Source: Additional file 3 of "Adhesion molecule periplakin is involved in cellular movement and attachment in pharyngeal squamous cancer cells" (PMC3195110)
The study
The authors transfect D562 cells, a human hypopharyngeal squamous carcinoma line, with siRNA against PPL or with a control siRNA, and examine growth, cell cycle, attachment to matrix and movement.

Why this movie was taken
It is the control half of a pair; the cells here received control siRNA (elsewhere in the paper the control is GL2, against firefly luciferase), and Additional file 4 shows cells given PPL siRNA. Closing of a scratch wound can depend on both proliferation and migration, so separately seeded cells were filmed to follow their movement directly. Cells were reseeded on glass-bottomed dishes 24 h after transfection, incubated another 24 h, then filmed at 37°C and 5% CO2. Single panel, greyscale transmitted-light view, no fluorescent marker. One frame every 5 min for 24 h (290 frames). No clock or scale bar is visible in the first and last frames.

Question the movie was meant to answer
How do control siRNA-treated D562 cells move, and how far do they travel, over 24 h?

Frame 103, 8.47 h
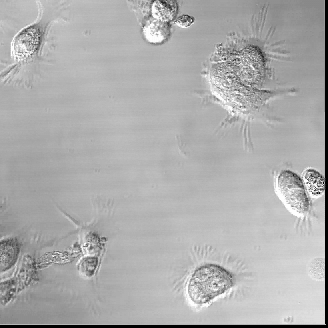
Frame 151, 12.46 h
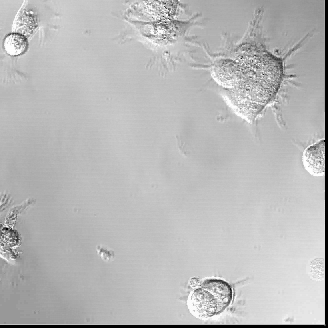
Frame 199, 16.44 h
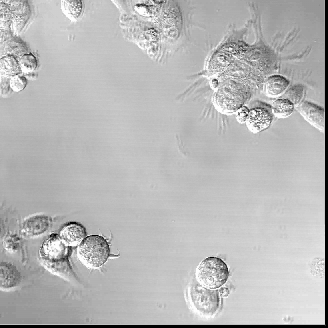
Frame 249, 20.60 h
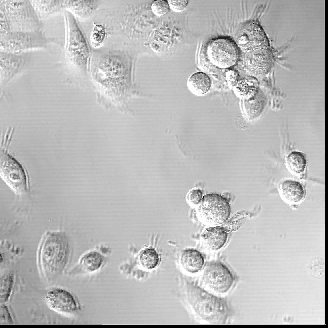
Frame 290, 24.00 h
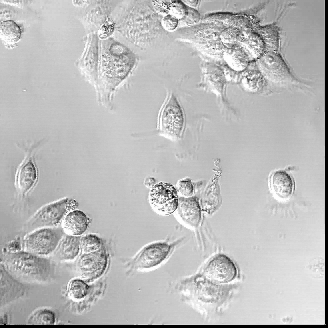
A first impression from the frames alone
A cast-off body sticks to a neighbouring cluster, and later a bright body sits in a vacuole-like space and seems to be released. Seen: a small crumpled body near the compact group is free at 7.47 h, is stuck to the upper cluster by 8.22-8.89 h, and is no longer distinct by about 10 h. From about 14.4 to 19 h a spread cell of that cluster shows round clear spaces with a bright compact body in or over them. From about 20.5 h a small granular body lies between the flat cells there until 24 h. Established: epithelial and carcinoma cells can engulf dying neighbours or fragments. Inference: this could be uptake, hours of holding, and expulsion of undegraded material by a non-professional phagocyte. Continuity of the body between 10 and 14 h is not shown, and it may only lie on top.

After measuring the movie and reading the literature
Dead-looking scrap clings beside cells; engulfment not shown
In one movie a small shrunken scrap jumps from one cancer-cell cluster to another and a similar scrap later sits on or between those cells, but the clear bubble nearby always lies beside it and stays with its own cell, so being eaten and spat out is not shown.

The proposal was that a squamous carcinoma cell swallowed a cast-off fragment, held it for hours in a vacuole and released it. The decisive test, showing whether the body is inside the cell, cannot be run on single-plane transmitted light. What follows concerns one event in one movie.

The transfer is real. A small refractile body rides on the compact group, is free in frame 91 and touches the upper cluster from frame 92. It is not absorbed near 10 h; it leaves the field, still outlined, at frames 115-118. Bright bodies enter from the same edge at 137-140 and 196-198. The gaps last about 1.4 and 1.3 h, so one, two or three bodies may be involved.

The clear round space is also real. Its shading is opposite to that of cells and debris in 14 of 14 samples, as expected of a fluid vacuole, though in 6 of 14 the range crosses zero, as it does in 4 of 8 samples of the body over the cells. The body is not in this space: their centres are 14-29 pixels apart in 33 of 33 tracked frames (213-245). They separate after frame 233 without visible opening or collapse of the vacuole.

Some measurements go the other way. Body and vacuole move together at 213-230, the body has a dark rim at 203-220, and at 141-170 the bright patch lies within the cell outline. These allow temporary wrapping, or a separate tight vacuole that the 33 of 33 count cannot exclude. After separation the body also shifts beside another cell before it settles, so it was not simply left behind.

The simplest reading is debris sticking to cell surfaces and junctions; its death and its position on top are inferred. Another granular body stays outside a cell pair for about 12 h in this movie, and in the PPL siRNA movie a round body and a granular scrap ride on cells. The two adhesion movies cannot test it. Complete uptake with later expulsion gets about 6-7%.

The paper, read in full with all figures viewed, does not mention the event (8, 16, 17, 31, 32, 37, 38). Apoptotic bodies held at epithelial junctions and then engulfed are known, and exit of inner cells from entotic vacuoles was seen in 4 of 13 MCF7 cases. Nothing new is shown here.

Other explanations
(a) Complete engulfment and later expulsion: about 7%. For: enclosed look (141-170, 203-220), co-movement (213-230), free later. Against: two off-field gaps, no cup closure or opening resolved, outline unchanged, never in the clear space (33 of 33).
(b) Partial or temporary wrapping without closure: about 18%. For: sits in a notch at the cell tip and co-moves. Against: no cup is resolved.
(c) Entosis with escape: about 2%. Against: the body is small and refractile and does not spread after separation (240-290).
(d) More than one body across the two gaps: about 50%, compatible with any of the above.
(e) The clear space is a nucleus: about 10%. For: weak shading at 215-222, and the two segments (to 193, from 206) may be different structures. Against: opposite shading sign to dense objects; by 239-245 the same cell also shows a separate granular, nucleus-like area.

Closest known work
Nearest: PMC5624876 (opened in passages): time-lapse of entosis; 4 of 13 traced MCF7 inner cells exited the vacuole. Same: carcinoma cells, exit from a host. Differs: whole inner cells in an enclosing vacuole; here a small body, none seen enclosing it.
PMC5158079 (opened in passages): extruded apoptotic cells and bodies sit at multicellular junctions of MDCK monolayers; neighbours extend protrusions over them and engulf them into LAMP1 vesicles. Same: dead bodies held at epithelial junctions. Differs: markers and confocal; fate is degradation.
PMC6695441 (opened in passages): phagocytosis of dead cells by 21 normal cell lines. PMC4609350 (opened in passages): cell-in-cell events in head and neck cancer tissue; definition includes cells that pass out. PMC7563411 (opened in passages): review; inner cells can escape.
Left as new: nothing shown. Intact expulsion of a dead fragment was not found in two limited searches, but it is not demonstrated here either.

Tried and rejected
Local-contrast tracking of frames 91-118 jumped to neighbouring cells; discarded (run A). First shading measurement had wrong positions for several objects because sheets were rescaled; redone. Bridging the off-field gaps by appearance: rejected. Saturated-pixel count as an inside/outside test: similar in both states, not decisive. My earlier wording that the body is simply left behind: corrected by tracking, since it also moves. Drift after frame 250: not reliable because cells enter the box.

